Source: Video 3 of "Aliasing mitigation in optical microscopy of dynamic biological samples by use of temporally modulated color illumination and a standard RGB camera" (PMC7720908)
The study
The authors vary the intensity of differently coloured light sources during each camera exposure, record with a colour camera, and computationally unmix and reconstruct image series of moving samples. They compare this "generalized sampling" with stroboscopic imaging (one short light pulse per frame).

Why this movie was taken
It tries the method in fluorescence. A live 3-dpf zebrafish larva, anaesthetised with tricaine and embedded in agarose, co-expresses ubiquitous cytoplasmic EGFP and mCherry; the beating heart is imaged on a light-sheet microscope (488 and 561 nm lasers, 20x water lens). Display is greyscale; brightness is fluorescence. After a title card, three labelled panels: Stroboscopic (top left), Degree 0 (top right; constant light over the exposure), Degree 1 (bottom left; two lasers ramped in opposite directions, then reconstructed). Bottom right is empty. The stroboscopic series was acquired first and the others afterwards, so they are separate recordings. Exposure 60 ms per frame; clock in ms at bottom left; scale bar 100 µm.

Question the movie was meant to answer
How do the beating heart's appearance and motion compare under the three sampling schemes?

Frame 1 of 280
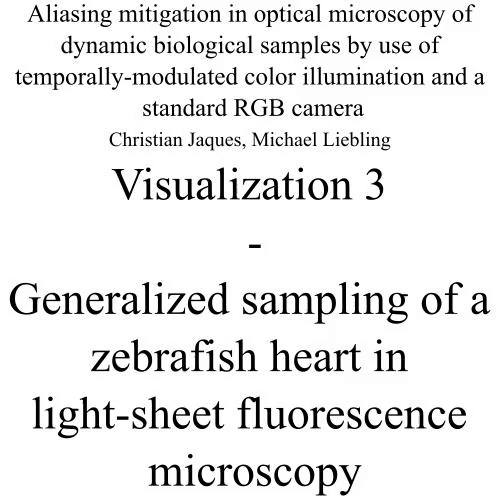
The system is the heart of a 3-day-old zebrafish larva, a looped tube already divided into an atrium and a ventricle. In larvae of this age, pacemaker cells at the venous inflow fire spontaneously, and excitation spreads through gap junctions across the atrium, slows at the atrioventricular canal, then sweeps the ventricle. Calcium entering each cardiomyocyte drives its sarcomeres to shorten, so the atrium empties into the ventricle before the ventricle ejects through the outflow tract. The wall is thin, a myocardial layer around an endocardial lining, and blood cells pass through the lumen. Such hearts typically beat about two to three times per second, though tricaine can slow them.

Because EGFP and mCherry both fill the cytoplasm of cells throughout the body, fluorescence should report where tissue lies in the light sheet, not calcium or voltage. A 60 ms exposure would span perhaps an eighth to a fifth of a beat, long enough for fast-moving walls to travel several micrometres or more. The experiment asks how faithfully each sampling scheme captures that motion.

This frame is only the title card, so the heart's phase, rate and condition cannot yet be judged.

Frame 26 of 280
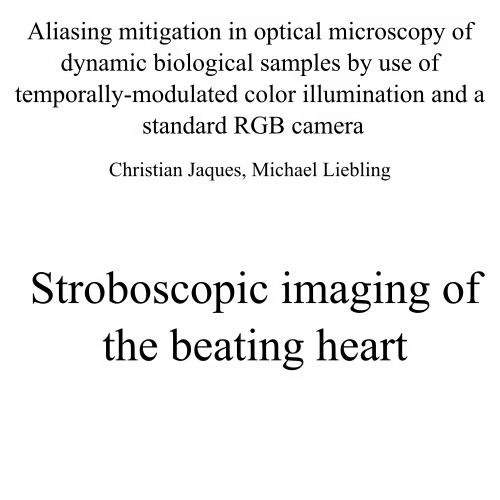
The heart is still not in view: a second title card announces stroboscopic imaging of the beating heart, so nothing can yet be said about its rate, rhythm or contraction.

The card does tell us how the heart will be sampled first. A light pulse that is short compared with wall motion should catch the myocardium nearly still, with sharp chamber edges, but it records nothing between pulses. If frames follow each other at about the 60 ms exposure time, a heart beating two to three times per second would be caught roughly five to eight times per beat. That is probably enough to follow the slower filling of the chambers. Brief events, such as the fastest part of systolic shortening, the opening and closing of the atrioventricular canal, or passing blood cells, could fall between pulses and look like jumps or misleading motion.

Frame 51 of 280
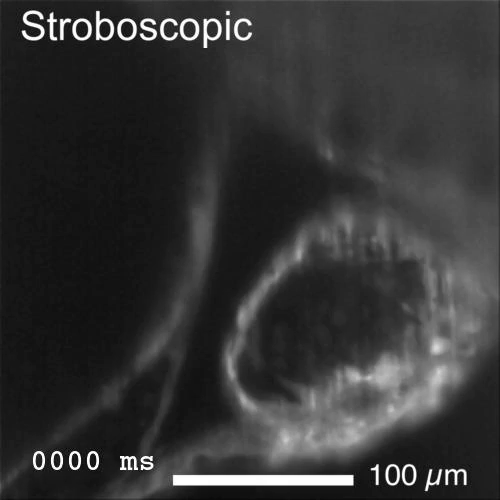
The heart is now in view, and one chamber appears open and blood-filled, with relaxed cardiomyocytes probably letting its wall stretch. Its lumen is roughly 100 by 80 µm, but at 0 ms there is no second phase to compare it with. Ubiquitous cytoplasmic fluorescence outlines the wall, while the lumen is dark with faint rounded spots that may be blood cells.

Most of the wall is a thin band under about 10 µm. On one side the chamber rests against much thicker tissue: bright cells bulge into the lumen, a darker band lies behind them, and beyond it a broad outer layer runs on past the chamber as a strip along the edge of the animal. That outer layer is therefore probably body wall, and the dark band the narrow gap between it and the heart. The thickness on this side is not good evidence for myocardial trabeculae, so the chamber could be the ventricle or the atrium. The fine parallel streaks are probably an imaging effect, not sarcomeres.

The dark space on the chamber's free side is probably the fluid-filled pericardial cavity, which gives the heart room to move. The thin sheet beyond it, which splits in two, is likely pericardium with the tissue covering the yolk or body.

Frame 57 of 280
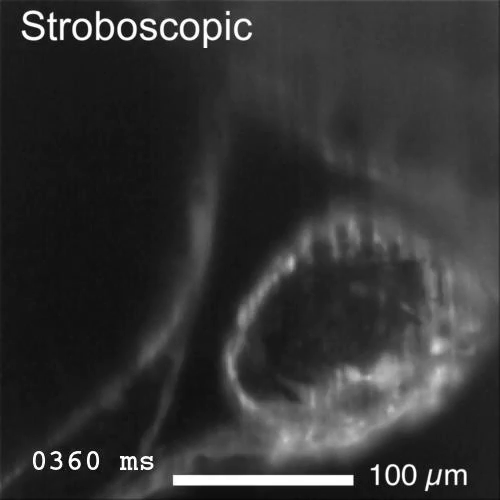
The heart is beating, and the chamber completes about one cycle. It is broad at 60-120 ms, its upper wall then moves inward about 12 µm by 240 ms, and it is nearly back to its starting outline by 360 ms. That suggests roughly 2.8 beats per second, although one return cannot establish the rhythm. The lumen in this section loses about a quarter of its area. Shortening cardiomyocytes probably pull the wall in, and it recoils as they relax and blood refills the chamber, so 0 ms falls late in filling. On the thick side the bright lumen-facing cells shift several micrometres into the lumen while the outer layer stays still, as expected if only the inner layer is heart and the outer one is body wall.

At 120 ms, when the chamber is broad, the pericardial sheet facing it swings about 5 µm toward it and falls back by 180 ms. The unseen chamber may be pulling on it or displacing fluid.

At 240 ms a thin inner layer stands apart from the outer wall at the chamber's free end, and by 300 ms it is reduced to a short flap. This may be endocardium over cardiac jelly, or a fold. An elongated body, probably a blood cell, moves about 13 µm through the lumen from 120 to 180 ms.

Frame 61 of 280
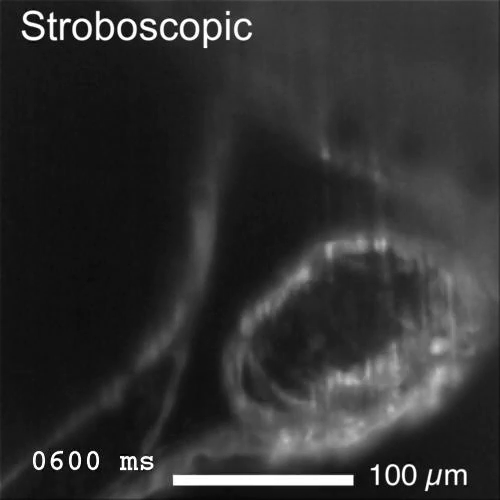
The chamber finishes filling and enters its next contraction. It stays broad through 360-480 ms, then the upper wall moves inward to 600 ms, roughly 12 µm in all. On the opposite side the lumen-facing cells also move in by about 6 µm, while the outer layer, probably body wall, does not move. The motion fits shortening cardiomyocytes drawing the chamber in against a fixed neighbour. The upper wall also changes from a broad, ragged band to a thin line. Contracting myocardium would be expected to thicken, so this probably reflects the wall tilting or sliding through the light sheet, and the area in this section is a poor guide to ejected volume.

The pericardial sheet again swings about 5 µm toward the chamber at 480 ms, 360 ms after the last time, so this pulse is tied to the beat.

A short inner flap still projects at the free end at 360-420 ms. It lies close to the wall at 480 ms, then separates as an arc enclosing a dark pocket by 600 ms. Its return 360 ms after the similar view at 240 ms supports a regular beat. It is probably endocardium over cardiac jelly, though a valve leaflet or trabecular strand remains possible.

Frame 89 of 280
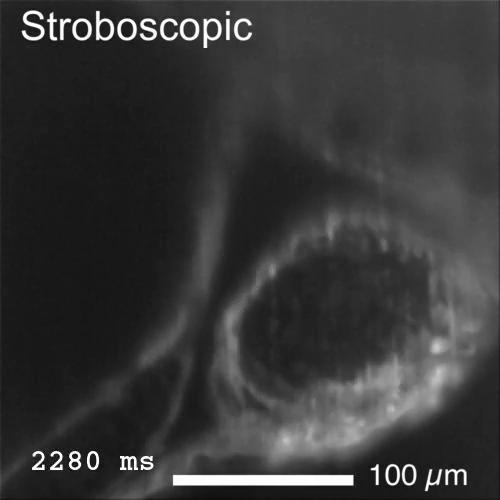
The heart keeps a regular beat. The 600 ms shape recurs between 2040 and 2100 ms, which fits four cycles of about 365 ms, or 2.7 beats per second, so the pacemaker seems to be firing steadily under tricaine. Within this beat the upper wall moves inward about 15 µm from 1920 to 2100 ms, probably as cardiomyocytes shorten. Most of its outer edge springs back by 2160 ms, while the lumen is fully broad again only at 2280 ms. This suggests quick elastic recoil followed by filling, although wall sliding through the light sheet could contribute.

At the free end, the inner layer lifts off the wall during narrowing, and by 2160-2220 ms only a short flap remains clear. The pocket behind it looks darker than the lumen, which favours cell-free cardiac jelly beneath endocardium over blood. On the thick side a dark gap opens behind the bright lumen-facing cells from 2100 to 2220 ms, as they move away from the motionless outer layer. This looks like the chamber pulling away from the body wall, so it says little about trabeculae or about which chamber this is.

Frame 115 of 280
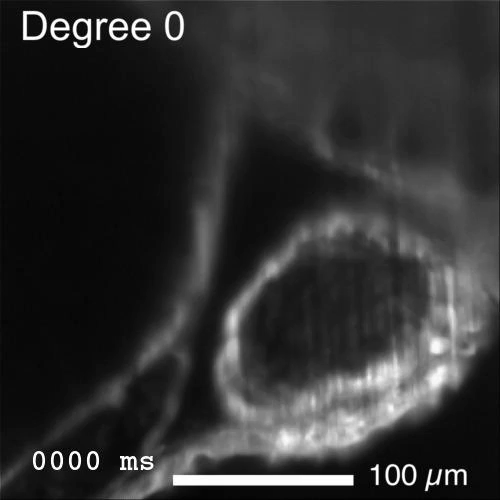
The heart is in the same plane with its chamber broad and open, but this is the start of a separate recording, so its change from 2280 ms is a difference in phase and sampling rather than one continuous movement. The body wall lies almost exactly where it did, so the larva has hardly drifted and the two recordings can be compared.

Constant light now averages tissue position over the exposure. At the 15 µm per 180 ms measured earlier, contraction would smear the upper wall by about 5 µm. Its edge remains fairly crisp, so the cardiomyocytes are probably relaxed and the wall moving slowly, perhaps late in recoil or filling.

On the thick side, a darker band again separates the lumen-facing cells from the outer layer, as expected for a gap between the chamber and the body wall. At the free end, the inner flap is no longer distinct, whether apposed to the wall or blurred. The higher contrast says nothing about the amount of fluorescent protein, because exposure and display scaling both differ between the recordings.

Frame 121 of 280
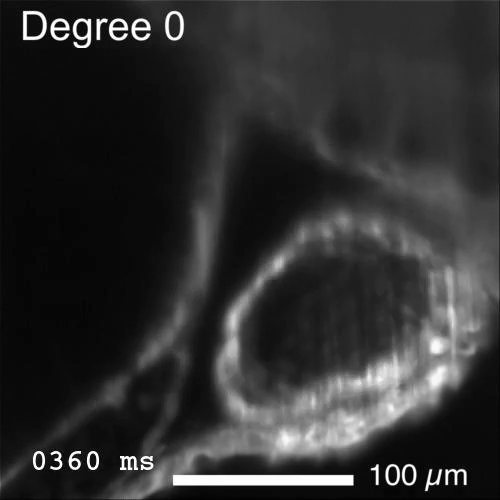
The heart completes almost one full beat in this recording, with an outline at 360 ms close to that at 0 ms, so its rate still fits about 2.7-2.8 beats per second. The chamber changes little until about 60 ms, then its upper wall moves inward roughly 10 µm, leaving the lumen narrowest at 180 ms, about a quarter smaller in section. Much of the wall springs back by 240 ms, and the lumen keeps widening to 360 ms. This fits cardiomyocyte shortening, then quick recoil and slower filling, and places 0 ms near end-diastole.

At the free end, a slanting inner flap stands off the wall at 240-300 ms and is indistinct again by 360 ms. Its absence at 0 ms is therefore probably mostly a matter of phase rather than blur. Probably it is endocardium or a fold pulled through the light sheet as the wall recoils. A thin strand near the opposite end stays put at 240-300 ms, so it is more likely attached tissue than a drifting blood cell.

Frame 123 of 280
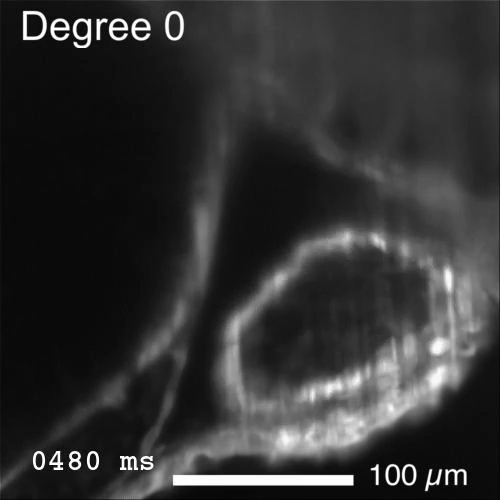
The chamber starts its next contraction on schedule. It stays broad through 360-420 ms, with the upper wall shifting only about 2 µm, then that wall moves inward roughly 7 µm by 480 ms. This repeats the hold and onset seen near 0-60 ms, one cycle of about 360 ms earlier, so the rhythm still looks steady. Cardiomyocyte shortening, as excitation reaches this wall, probably drives the change. The pericardial sheet leans about 3 µm toward the chamber while it is broad at 420 ms and falls back by 480 ms, the same beat-linked pulse as under stroboscopic light.

At 420 ms faint rounded spots stand out in the lumen, and they are less distinct at 480 ms. If these are blood cells, they may be nearly still just before contraction and then blur within the 60 ms exposure as flow begins, though the fine streaks make this uncertain.

At the free end, hazy tissue rounds off the lumen's corner at 420 ms, and a thin, sharp inner edge replaces it by 480 ms, probably wall sliding through the light sheet. The dark gap behind the thick side's lumen-facing cells also becomes clearer as they draw away from the body wall.

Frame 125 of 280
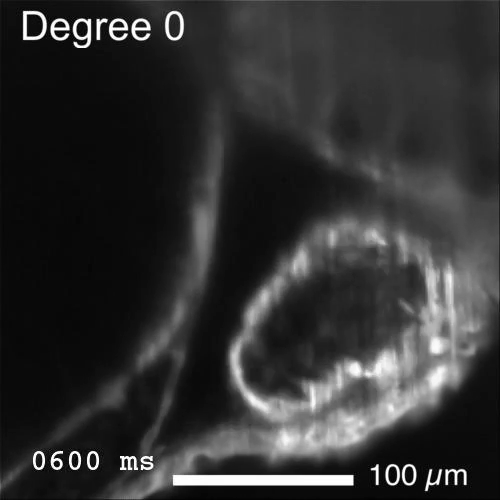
The chamber reaches its narrowest point and begins to recoil, still on the 360 ms schedule: 540 and 600 ms repeat the phases seen at 180 and 240 ms. By 540 ms the upper-left wall and the free end have moved inward about 8-10 µm, probably as cardiomyocytes shorten. By 600 ms the top of the outer wall has sprung out about 8-10 µm while the free end has returned only a few micrometres at most, so recoil is uneven around the chamber.

The lumen widens by only about a tenth, because the top wall has changed from a thin edge to a broad, hazy band. Still-shortened myocardium could thicken it, but an oblique cut as the wall slides through the light sheet is just as likely.

The thin strand near the end opposite the free end reappears at 600 ms, strengthening the case for attached tissue over a blood cell. The lumen-facing cells on the body-wall side bunch into bright bulges, fitting a chamber wall that is still shortened there.

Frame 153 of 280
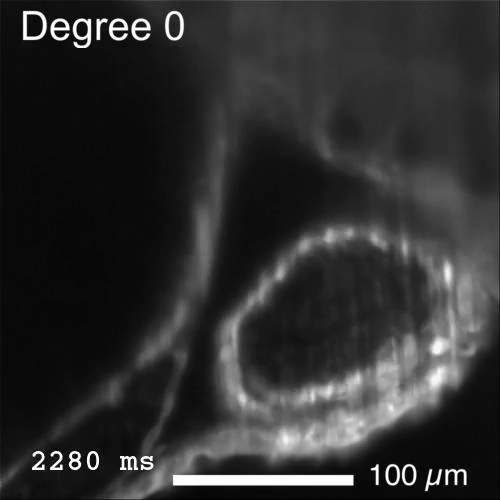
The heart keeps its rhythm. The 600 ms shape recurs between 2040 and 2100 ms, slightly closer to 2040, so four beats average about 365 ms (2.7 per second), the same as the stroboscopic rate. The relaxed chamber is broadest at 2220 ms, and by 2280 ms its upper wall is moving in again, much as at 1920 ms, as the next contraction begins.

Within this beat, the upper wall flattens inward by 1980 ms. The free end is farthest inward, roughly 9 µm, at 2040 ms, when the top is already springing back. This lag may reflect excitation reaching cardiomyocytes at different times, though twisting or tilting of the chamber could produce it, and 60 ms exposures blur the order.

The strand stays anchored from 2040 to 2160 ms, then disappears, so it is probably attached tissue moving through the light sheet. An inner layer with a dark pocket behind it stands off the free end during contraction at 1980 ms. A flap is clearest in recoil at 2160 ms and gone by 2220 ms. The lumen-facing cells on the body-wall side bunch up from 2040 to 2160 ms and flatten during refilling, as a shortening and then stretching chamber wall would.

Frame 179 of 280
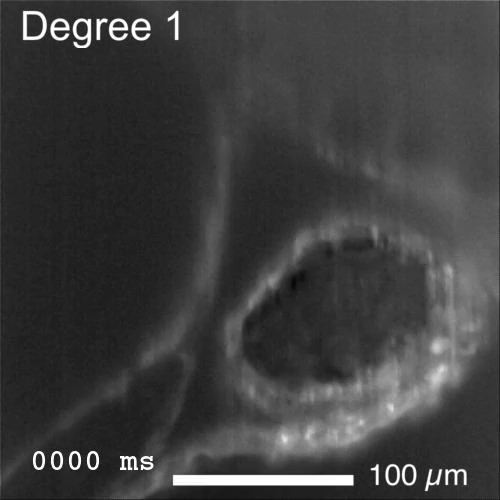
The heart is again caught with its chamber broad and open, probably relaxed and near end-diastole. This starts a new series, so the difference from 2280 ms is not one continuous movement. The body wall and its bright cells sit almost where they were, so the larva has hardly drifted, while the free end lies about 3-4 µm further inward. That small offset could be an early stage of contraction or late filling, and one time point cannot separate them.

Hazy tissue again rounds off the lumen's corner at the free end, much as at 420 ms in the constant-light series, just before contraction. Small very dark patches hug the lumen side of the upper wall and part of the opposite wall. They are probably reconstruction undershoot where tissue moved or the two labels differed, rather than cardiac jelly. The weaker contrast, including the fainter gap between the chamber and the body wall, likewise need not mean tissue has changed.

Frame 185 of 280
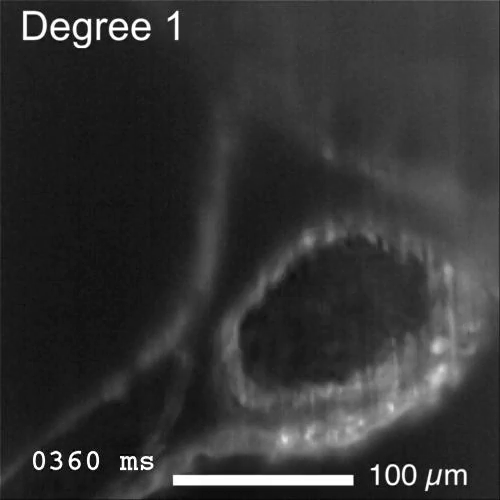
The chamber completes about one beat and comes back broad at 360 ms, so the rate still fits roughly 2.7-2.8 beats per second. The upper-left wall is already moving inward at 60 ms and reaches about 10 µm of travel by 120 ms, when the lumen is narrowest. It springs back through 180-240 ms, with slower widening after that, as expected for cardiomyocyte shortening, recoil and then filling. Contraction so soon after 0 ms favours end-diastole or the first stage of shortening over late filling. At 360 ms the free end lies a few micrometres further out, probably slightly earlier in the cycle, as a period just over 360 ms would give.

At the free end, an inner arc stands off the wall during narrowing at 60 ms and again at 300 ms, then is lost by 360 ms, so it accompanies both contraction and refilling. The stroboscopic series also showed it, so it is probably real endocardium or a fold, although reconstruction may exaggerate the dark pocket behind it. The lumen-facing cells on the body-wall side again bunch up when the chamber is narrow and flatten on refilling.

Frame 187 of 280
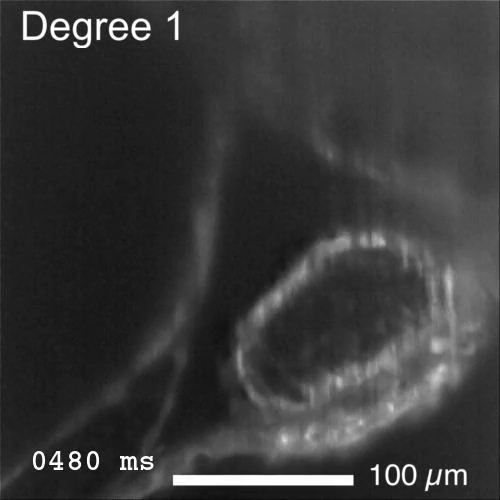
The chamber contracts again on schedule: 420 and 480 ms repeat the phases seen at 60 and 120 ms, so the period is still near 360 ms. Between 360 and 480 ms the upper wall and free end move inward about 7-10 µm, with most of the narrowing after 420 ms, probably as cardiomyocytes shorten.

The inner arc appears at 420 ms, while the chamber is still fairly broad, and runs into the cells lining the lumen on the body-wall side, as a continuous endocardial lining or fold would. By 480 ms a thin edge bounds the free end with haze outside it, so either the pocket has closed or another part of the wall has entered the light sheet.

On that side the lumen-facing cells shift inward about 6 µm and the darker band behind them widens, while the outer layer does not move. The whole chamber wall therefore seems to contract, drawing away from a fixed body wall as the gap between them opens.

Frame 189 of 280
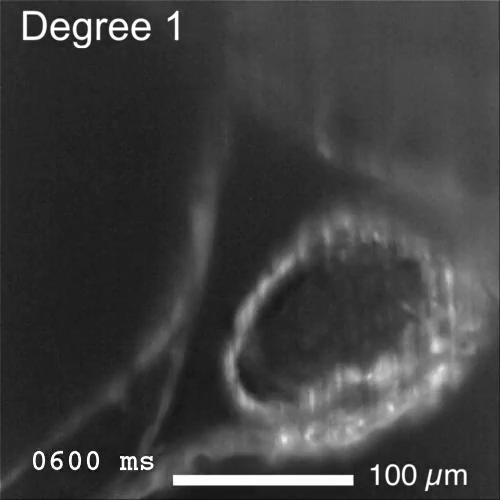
The chamber recoils and begins to refill, about 360 ms after the matching recoil at 180-240 ms, so the rhythm stays steady. As cardiomyocytes relax, stretched tissue and inflowing blood probably push the wall out. By 600 ms the upper-left wall has moved outward up to about 10 µm, the free end about 3-7 µm.

At 540 ms the upper-left wall looks double, but it is a single band before and after. Fast motion during the exposure, leaving a ghost in the reconstruction, is likelier than layers separating.

The side facing the body wall lags: its lumen-facing cells stay bunched into bright bulges at 600 ms, with the dark gap behind them only partly closed. This part of the chamber wall may relax late, or a different slice may be in view. The thin strand opposite the free end reappears at 540-600 ms, as it did during recoil under constant light, strengthening the case for attached tissue. At the free end, a faint inner film again borders a dark pocket.

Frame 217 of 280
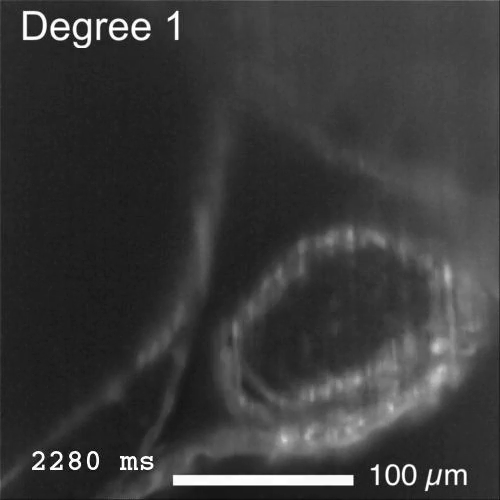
The heart holds a regular rhythm to the end of this series. The 600 ms shape recurs almost exactly at 2100 ms, so four beats average about 373-375 ms, or 2.7 per second. That is about 2% slower than the roughly 365 ms of the two earlier recordings, a small drift in pacemaker rate that temperature or anaesthetic could cause. As a period slightly over six frames predicts, 2280 ms shows an earlier stage of contraction than 1920 ms.

Within this beat the chamber is narrowest near 1980 ms, its upper-left wall and free end spring out by 2040-2100 ms, and filling probably broadens it until 2220 ms. By 2280 ms that wall is moving inward again as cardiomyocytes probably begin to shorten.

The inner arc merges with the wall only at 2220 ms, then stands off again at 2280 ms. Stretch may press endocardium against myocardium and shortening let it buckle, though a fold crossing the light sheet fits too. The strand returns at 2040-2100 ms, again favouring attached tissue, while the lumen-facing cells on the body-wall side bunch up, then flatten during filling.

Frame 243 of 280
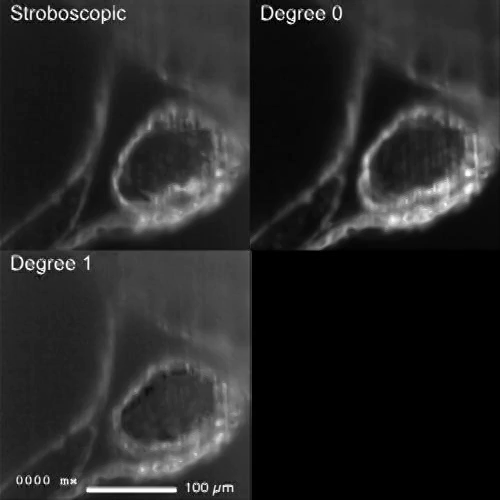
The heart is broad or filling in all three panels, and each replays the start of its own recording, so no new beat has occurred. The shared clock does not mean a shared cardiac phase. The earlier series reached their narrowest points at roughly 260, 185 and 120 ms (stroboscopic, Degree 0, Degree 1), so at 0 ms this chamber is probably still filling, near end-diastole, and just starting to shorten, respectively.

The tissue fits that order: under stroboscopic light the upper wall is broad and ragged, the lumen smaller, a flap projects at the free end, and the cells lining the body-wall side bulge inward. Under constant light the lumen is wide and the flap absent. Differences in wall shape therefore cannot be credited to sampling alone. The outer arm of the forked membrane and the body wall's bright cells sit in matching places, suggesting little drift. The dark patches lining the upper wall appear only in Degree 1, supporting reconstruction undershoot over cardiac jelly.

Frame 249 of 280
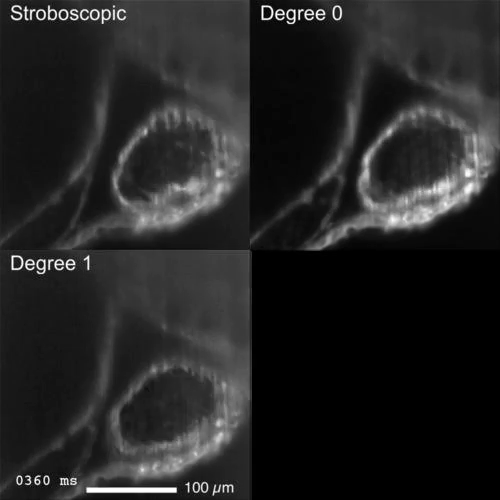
The heart runs through about one beat in each replayed recording, at staggered phases: the chamber is narrowest near 120 ms in Degree 1, 180 ms in Degree 0 and 240-300 ms under stroboscopic light. All three are close to their starting outlines by 360 ms, so a rhythm of about 360-375 ms looks much the same whichever scheme samples it.

Once aligned by phase, the tissue agrees too. Through the first 60-180 ms after the narrowest point, as relaxing myocardium refills, a slanting flap stands off the free end in every recording, so it is probably real endocardium or a fold rather than a product of reconstruction. The pocket behind it is blackest in Degree 1, which reconstruction probably exaggerates.

The pericardial sheet swings toward the chamber in all three panels, each time when that panel's chamber is near its broadest, so the pulse follows the heart and not the clock. The bright elongated body moves through the lumen only in the stroboscopic series, at 120-180 ms. If it is a blood cell, longer exposure could smear it away elsewhere, but it may simply have been absent from those separate recordings.

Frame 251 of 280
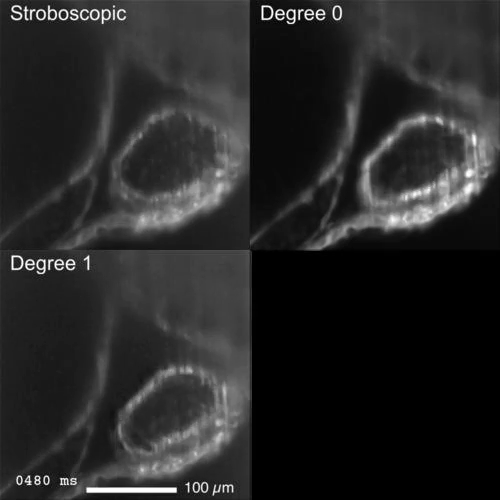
The heart starts its next contraction in all three recordings, with the same stagger. In Degree 1 the wall moves inward through 420 ms and is near its narrowest by 480 ms. In Degree 0 it is partway through shortening at 480 ms, and under stroboscopic light the chamber is still broad, probably at or near end-diastole.

The stagger gives a useful match: Degree 1 at 360 ms, Degree 0 at 420 ms and stroboscopic at 480 ms show nearly the same state, a broad lumen whose free-end corner is rounded off by hazy tissue. Because a short pulse also catches this haze, it is probably obliquely cut wall or endocardium, not motion smear.

One step later, Degree 1 at 420 ms resolves an inner arc and dark pocket, whereas Degree 0 at 480 ms shows only a sharp-edged band. Averaging over the exposure may fill the pocket, though a small phase difference could too. In both, the lumen-facing cells beside the body wall again shift inward as the chamber narrows.

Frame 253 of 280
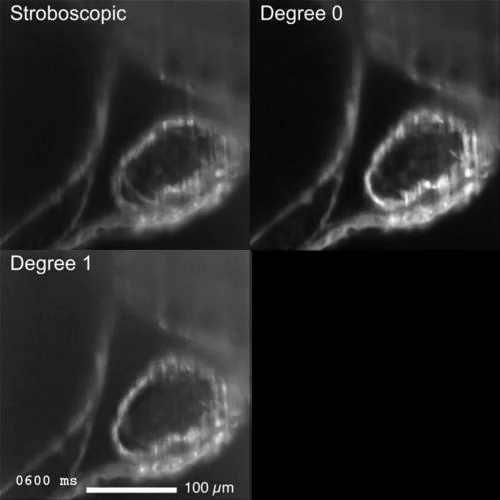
The heart passes through contraction and recoil, again in staggered order. Under stroboscopic light, the upper-left wall moves inward from a broad chamber at 480 ms to 600 ms, probably as cardiomyocytes shorten. Degree 0 is narrowest at 540 ms and is springing back by 600 ms. Degree 1 begins recoiling at 540 ms and is broad again by 600 ms, as relaxed tissue probably refills.

The stroboscopic chamber at 540 ms has a sharp-edged free-end band much like Degree 0 at 480 ms, and only at 600 ms does the inner arc enclose a dark pocket. A short pulse thus shows the same pocketless stage, so the phase difference I raised is likelier than averaging to explain its absence from Degree 0.

During recoil, the upper-left wall is double in Degree 1 but a single broad band in Degree 0, fitting a reconstruction ghost. The thin strand appears in both at 600 ms, in the same place, favouring attached tissue.

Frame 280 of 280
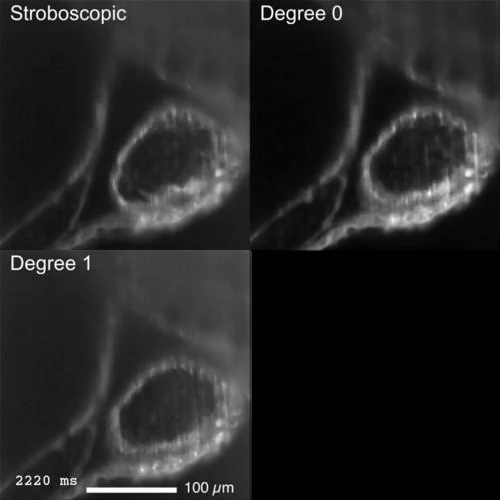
The heart is still beating steadily when the comparison ends. Under stroboscopic light, the 1860 ms state, with its broad lumen and short flap at the free end, recurs at 2220 ms, again fitting about 2.7 beats per second.

At 2220 ms the chamber is refilling under stroboscopic light, near end-diastole in Degree 0 and at end-diastole or just starting to shorten in Degree 1, whose thin-edged free end resembles the stroboscopic view at 1980 ms. Over about six beats Degree 0 has kept its lead of some 75 ms over the stroboscopic series, whereas Degree 1's lead over Degree 0 has shrunk from about 70 ms to about 25-30 ms. The pacemaker was therefore steady within each recording but about 2% slower in the last.

The pericardial sheet lies 3-5 µm nearer the chamber in Degree 0 and Degree 1 than at 600 ms. It does this once per beat, when the imaged chamber is near its broadest, so the unseen chamber may be emptying at that moment and drawing the sheet in. That would suit a ventricle topped up by the atrium, but is not proof. Matched by phase, all three schemes show similar wall motion and flap, with no clear evidence that sampling changes the beat itself.

